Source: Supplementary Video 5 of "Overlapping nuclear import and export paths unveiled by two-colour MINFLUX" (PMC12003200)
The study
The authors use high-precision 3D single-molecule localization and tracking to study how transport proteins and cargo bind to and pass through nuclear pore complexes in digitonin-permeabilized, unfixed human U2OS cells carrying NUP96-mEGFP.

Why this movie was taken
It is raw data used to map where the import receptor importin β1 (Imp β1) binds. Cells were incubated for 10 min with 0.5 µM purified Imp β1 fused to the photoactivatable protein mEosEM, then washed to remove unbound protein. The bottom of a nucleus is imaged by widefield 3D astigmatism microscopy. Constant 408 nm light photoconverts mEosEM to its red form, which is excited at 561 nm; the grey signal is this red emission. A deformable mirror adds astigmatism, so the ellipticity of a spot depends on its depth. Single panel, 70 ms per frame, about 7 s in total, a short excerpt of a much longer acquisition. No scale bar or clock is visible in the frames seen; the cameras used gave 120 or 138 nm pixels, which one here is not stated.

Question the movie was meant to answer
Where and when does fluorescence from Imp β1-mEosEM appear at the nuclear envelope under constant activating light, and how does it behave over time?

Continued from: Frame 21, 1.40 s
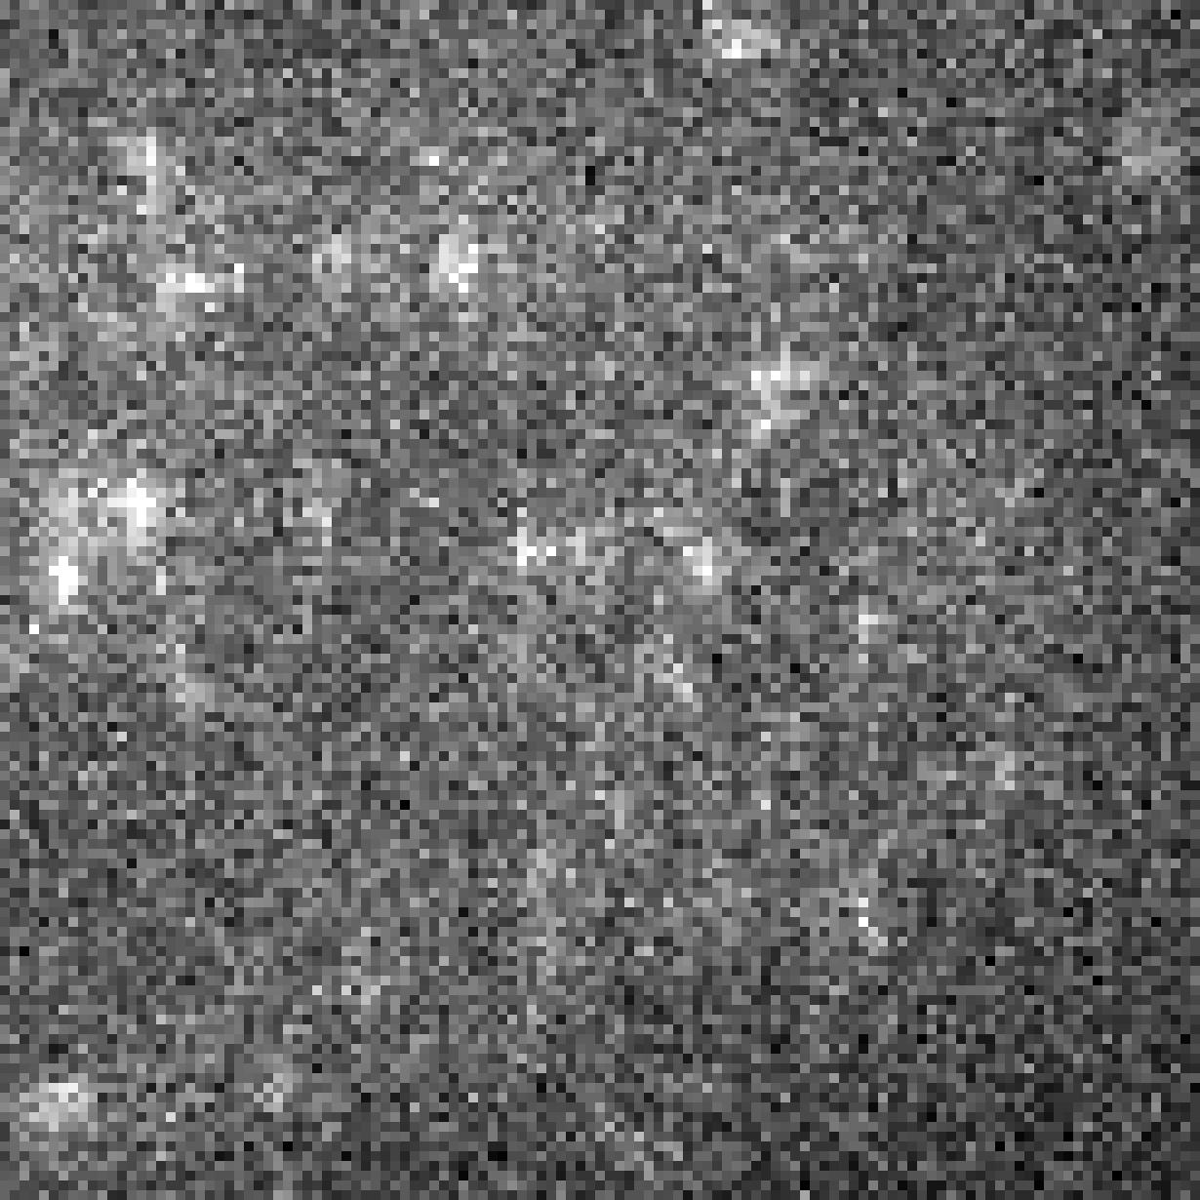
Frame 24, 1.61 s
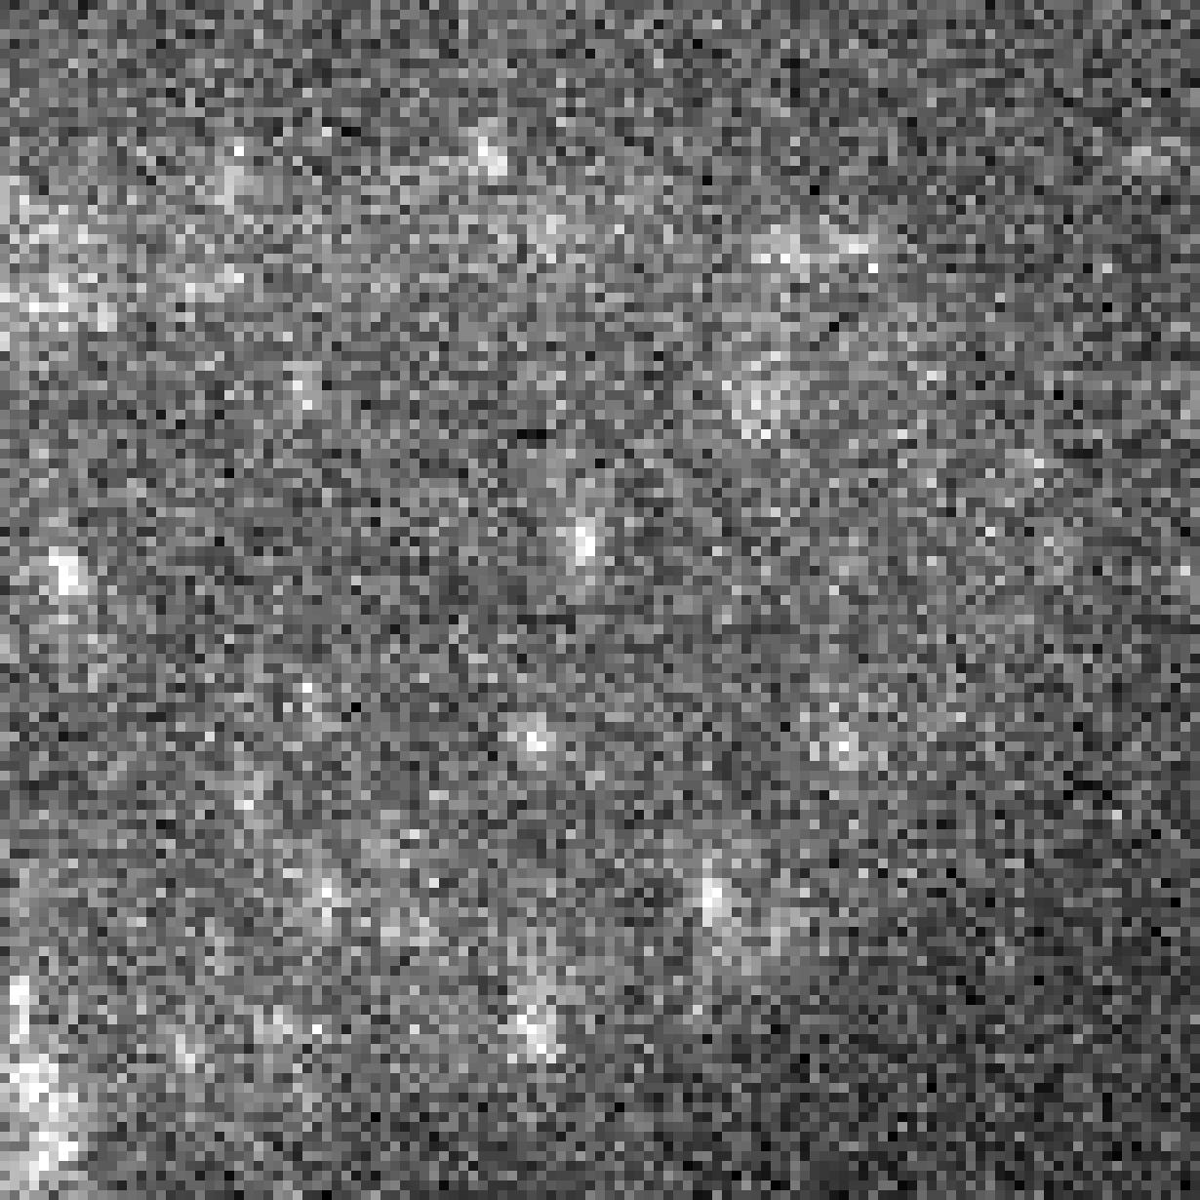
Importin β1 remains held at fixed sites while neighbouring molecules switch on and off independently. The two bright emitters at the left edge, about 1.5 µm apart, probably sit at different pores. The upper one dims at 1.54 s and is lost by 1.61 s, while the lower keeps its place throughout, as expected if each mEosEM bleaches, blinks or leaves by chance.

The emitter at the upper left still shows weakly, extending its apparent occupancy to about 0.7 s, unless successive importins lit up there. The faint one near the upper right corner also remains, but outside the apparent nucleus. Two other sites right of centre hold from 1.47 to 1.61 s.

High in the field, an emitter changes from sideways-stretched to more upright between 1.47 and 1.54 s, then nearly fades. A depth change within a pore is possible, but a neighbour lighting up is also plausible. In the lower left corner, signal grows brighter and longer, probably overlapping molecules. New emitters elsewhere replace those lost, so there is no sign of net release.

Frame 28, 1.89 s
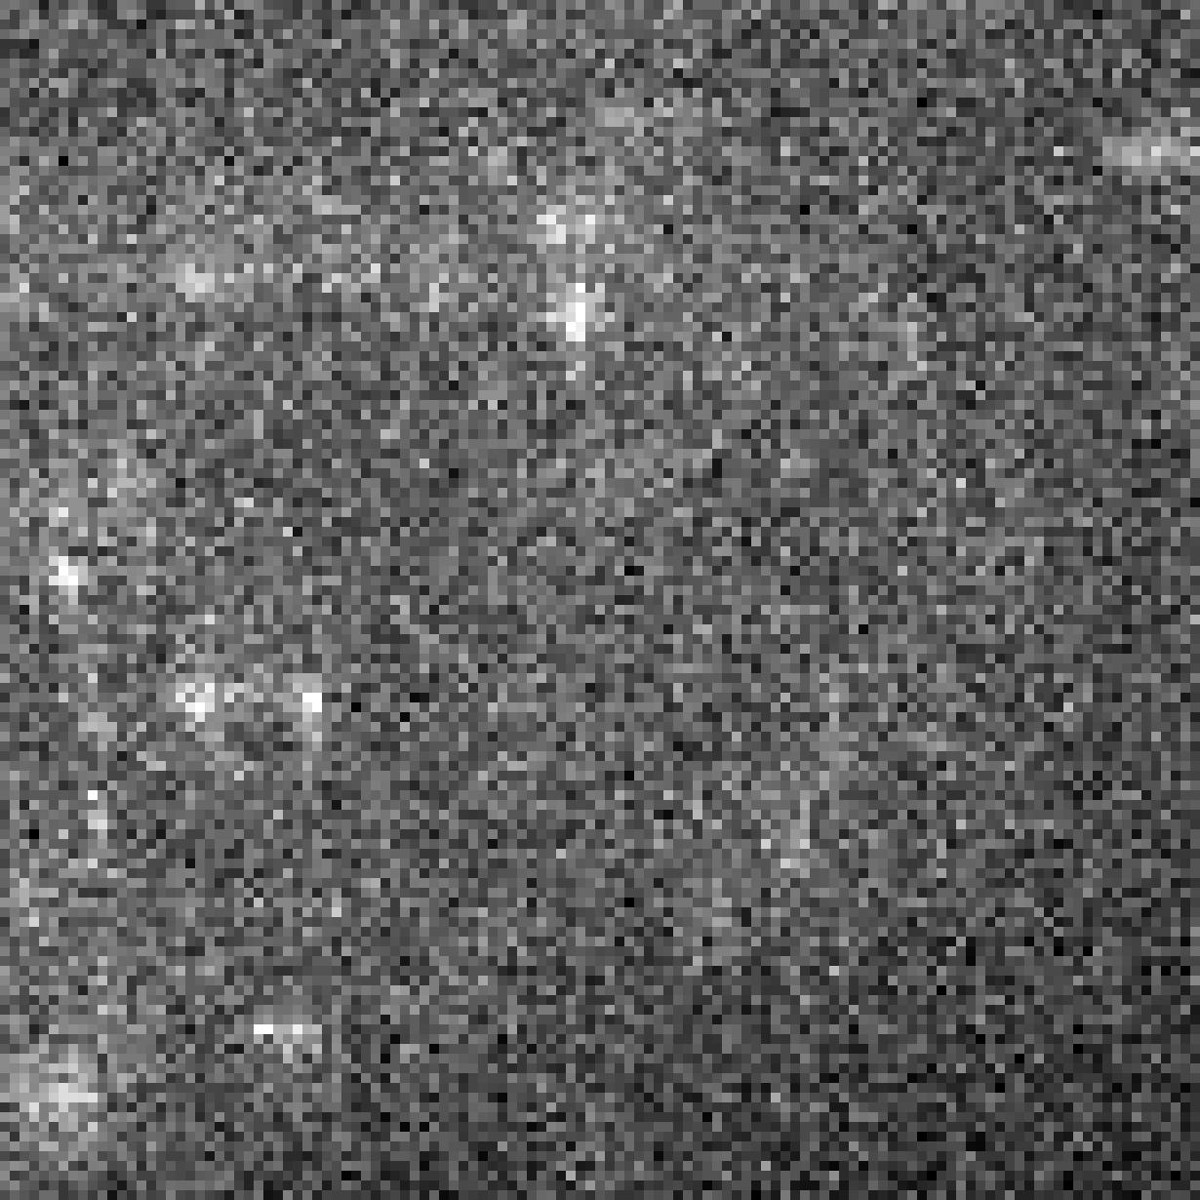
Importin β1 stays confined at some sites for about a second while its mEosEM tags switch around them. The emitter at the upper left is still present at 1.89 s, stretching its apparent occupancy from 0.91 s to nearly 1 s. Either one importin is held tightly, or several at a site light in turn. The lower left-edge site goes dark at 1.75–1.82 s and relights in place, as blinking or a second conversion there would produce.

Near the centre, two closely spaced emitters and a neighbour flare at 1.68 s, then largely vanish by 1.75 s, too abruptly to separate bleaching from release. Another importin, left of centre, holds from 1.68 to 1.89 s, when a neighbour more than a micrometre away lights up, probably at a different pore.

High in the field, signal seems to step inward. However, the middle site stays fixed from 1.75 to 1.89 s as the first emitter disappears and a third appears beyond it, favouring separate molecules over one travelling. The faint emitter near the upper right corner, outside the apparent nucleus, has by contrast shown steadily since the start and does not behave like the switching tags.

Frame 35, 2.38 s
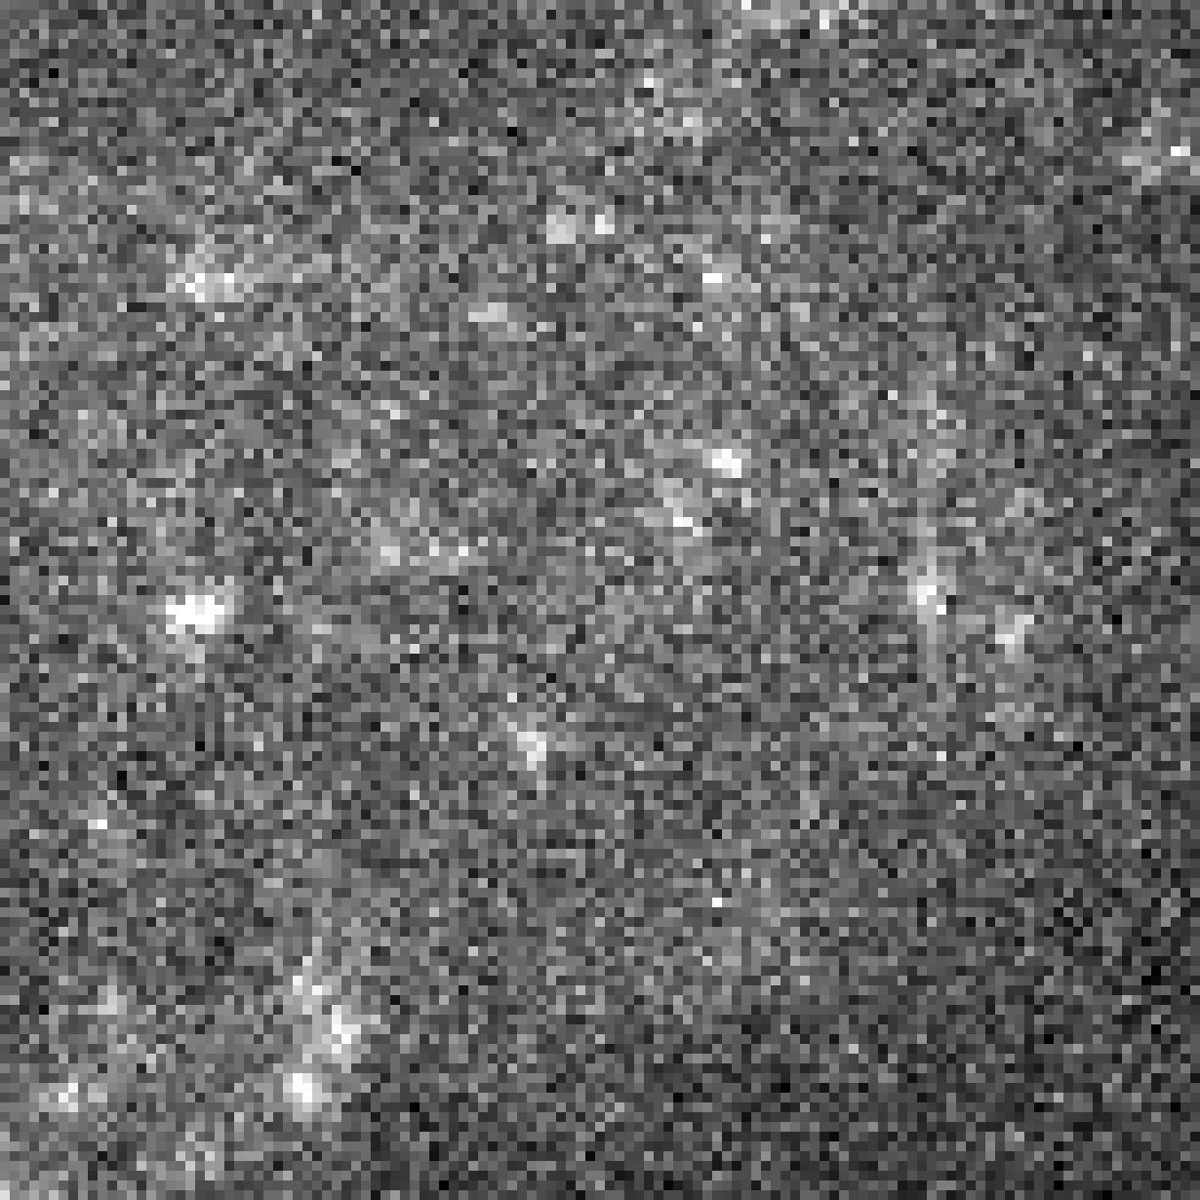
One importin β1 site now shows occupancy well beyond a second, while most other emitters still switch within a few frames. The upper-left emitter, indistinct only around 2.10 s, extends its apparent occupancy from 0.91 to 2.38 s, about 1.5 s. A sideways-stretched emitter high in the field also recurs in place from 1.89 to 2.38 s. Tight binding in pores fits, but successive conversions at one site could mimic a single long stay. The emitter near the upper right corner is still present too, but outside the apparent nucleus.

Of the pair left of centre, the left member is lost by 2.03 s while the right keeps its site until about 2.31 s, so the two behave independently. Clustered signal near the lower edge at 2.31–2.38 s is probably several neighbours lighting together.

Emitters are mostly sideways-stretched high in the field and upright toward the right, as an envelope curving through focus would give. None appears in the dark lower right corner, which supports the idea that the nucleus ends there.

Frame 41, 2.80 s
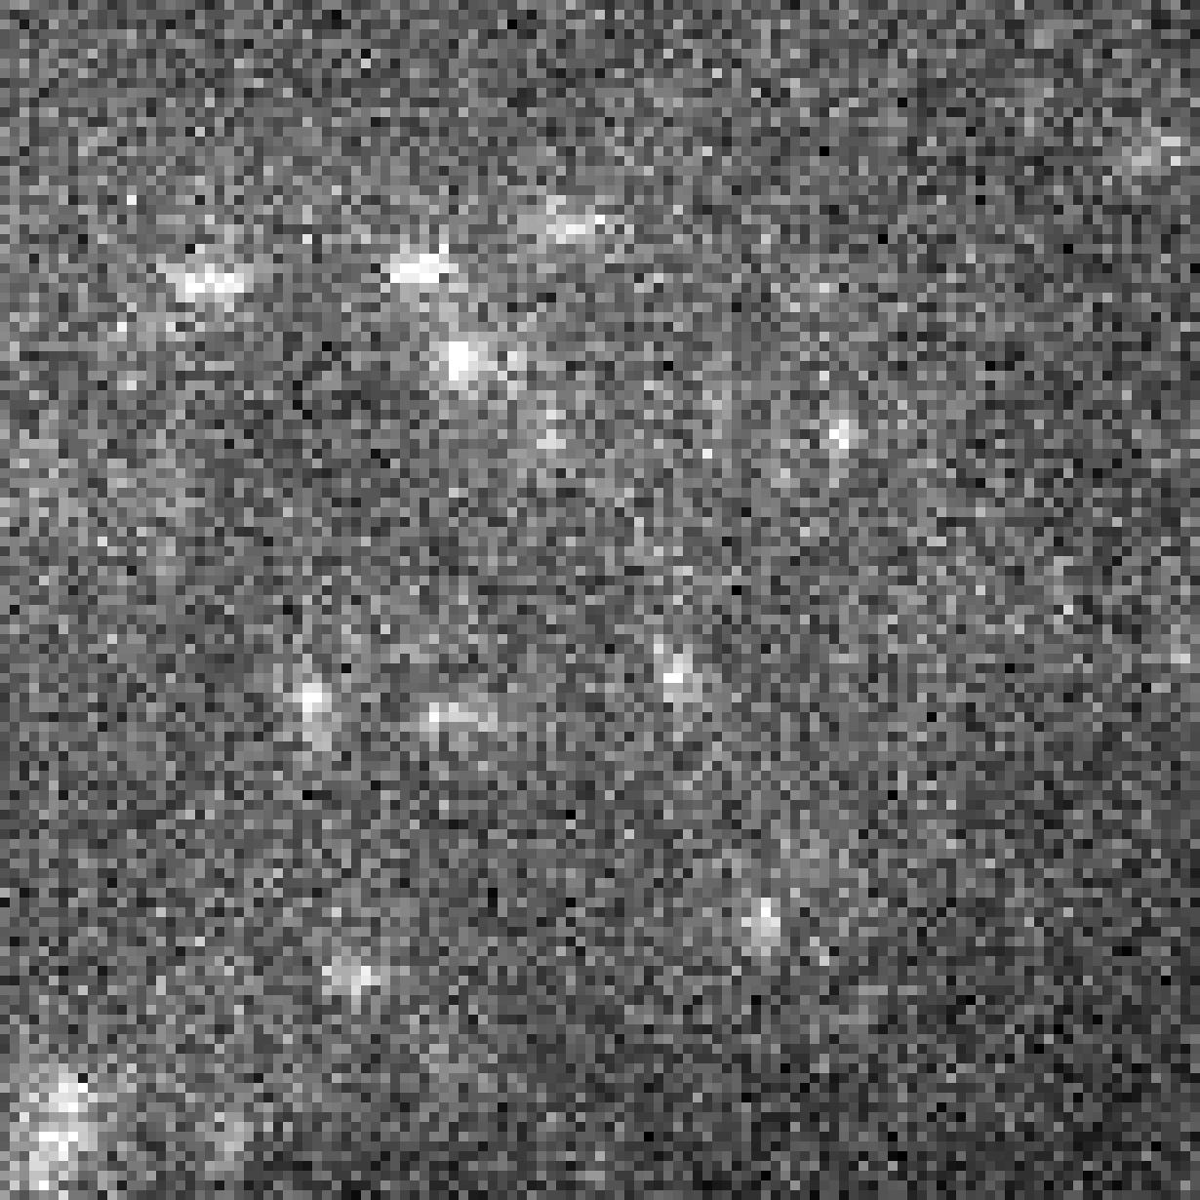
Importin β1 remains anchored at a few long-lived sites while most tags around it switch within a few frames. The emitter at the upper left extends its apparent occupancy from 0.91 s to about 1.9 s, and the sideways-stretched one high in the field recurs in place. Another right of centre holds from 2.45 s to now, at least 350 ms, and the central one holds from 2.59 s. Tight binding in pores probably explains this, though several importins lighting in turn could still mimic one long stay.

At the right, two upright neighbours fade separately and both are gone by now. High in the field, signal shifts from 2.66 to 2.80 s, but its direction reverses and the last step approaches a micrometre, favouring separate molecules.

Left of centre, the site that emitted from 1.68 to about 2.31 s relights by 2.66 s in the same place and again upright, so it is probably one binding site revisited by blinking or a new conversion. It now lies about 2 µm from a sideways-stretched emitter. Depth therefore probably varies locally, more than the smooth curve suggested earlier.

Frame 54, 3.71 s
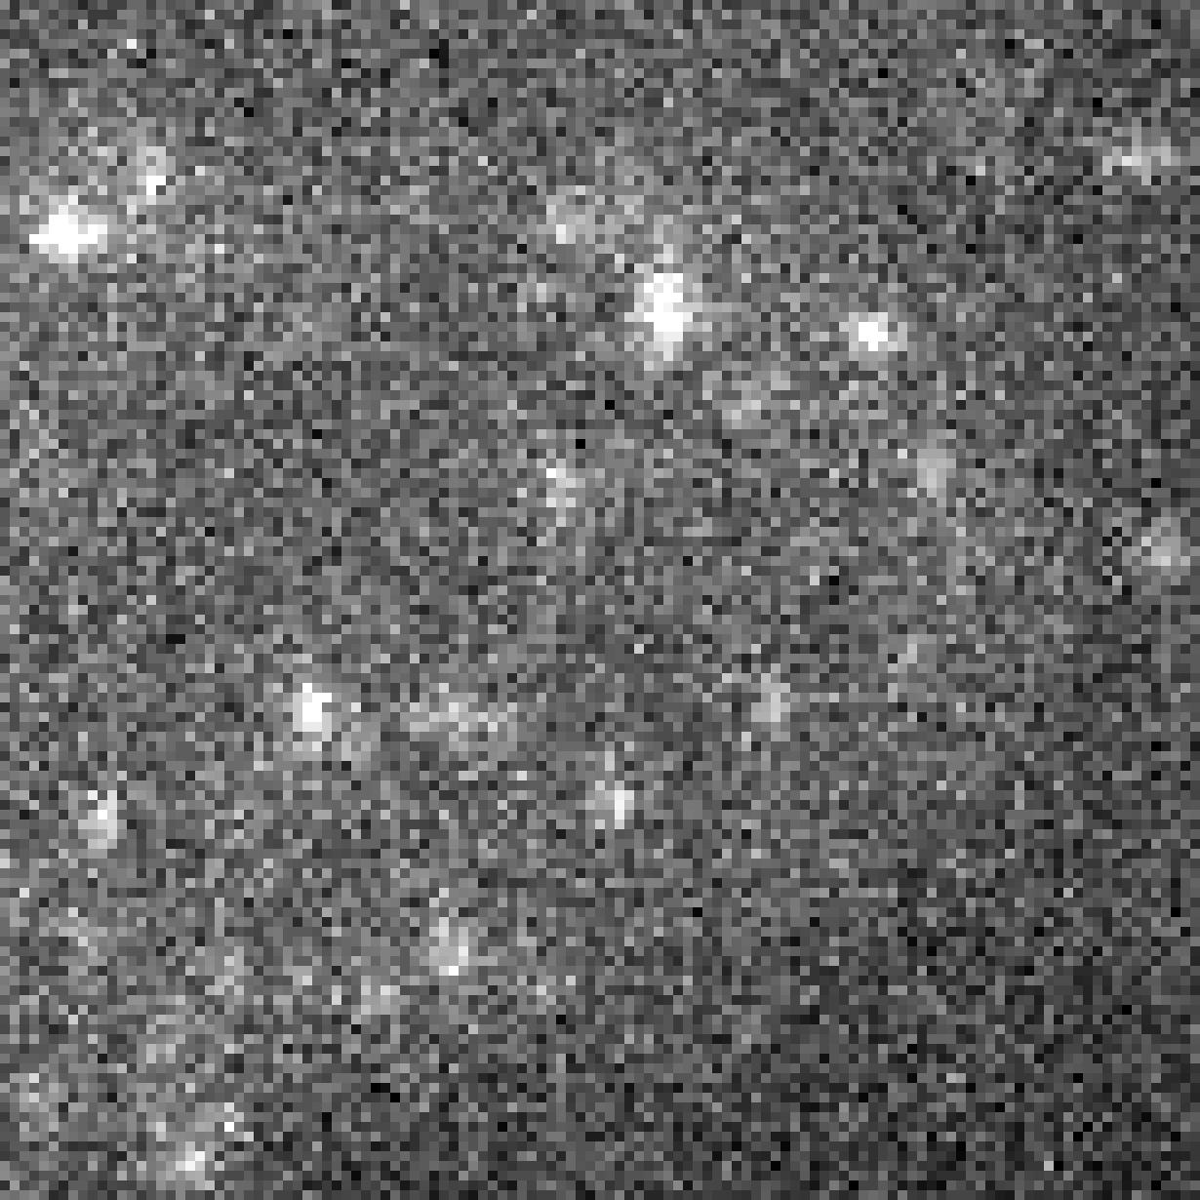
Importin β1 signal keeps returning to the same places, strengthening the case for discrete binding sites. Left of centre, the upright emitter holds its site to 3.15 s, is undetected at 3.22 and 3.43 s, then relights in place by 3.57 s with the same elongation. Its sideways-stretched neighbour, lost by 2.94 s, also returns by 3.71 s. Recovery of each shape suggests the two sites really differ in depth, whether one mEosEM blinked at each or another importin was converted there.

The stretched emitter high in the field still recurs. The upper-left one is lost by 2.94 s; later light over half a micrometre away is probably another molecule. The emitter near the upper right corner, outside the apparent nucleus, has glowed faintly without a clear gap since the start. So steady an output contrasts with the switching inside and could come from something other than pore-bound importin.

At 3.57 s several importins light together toward the right, but all are lost or very faint by 3.71 s. Elsewhere new emitters appear, so this is probably chance switching rather than coordinated release.

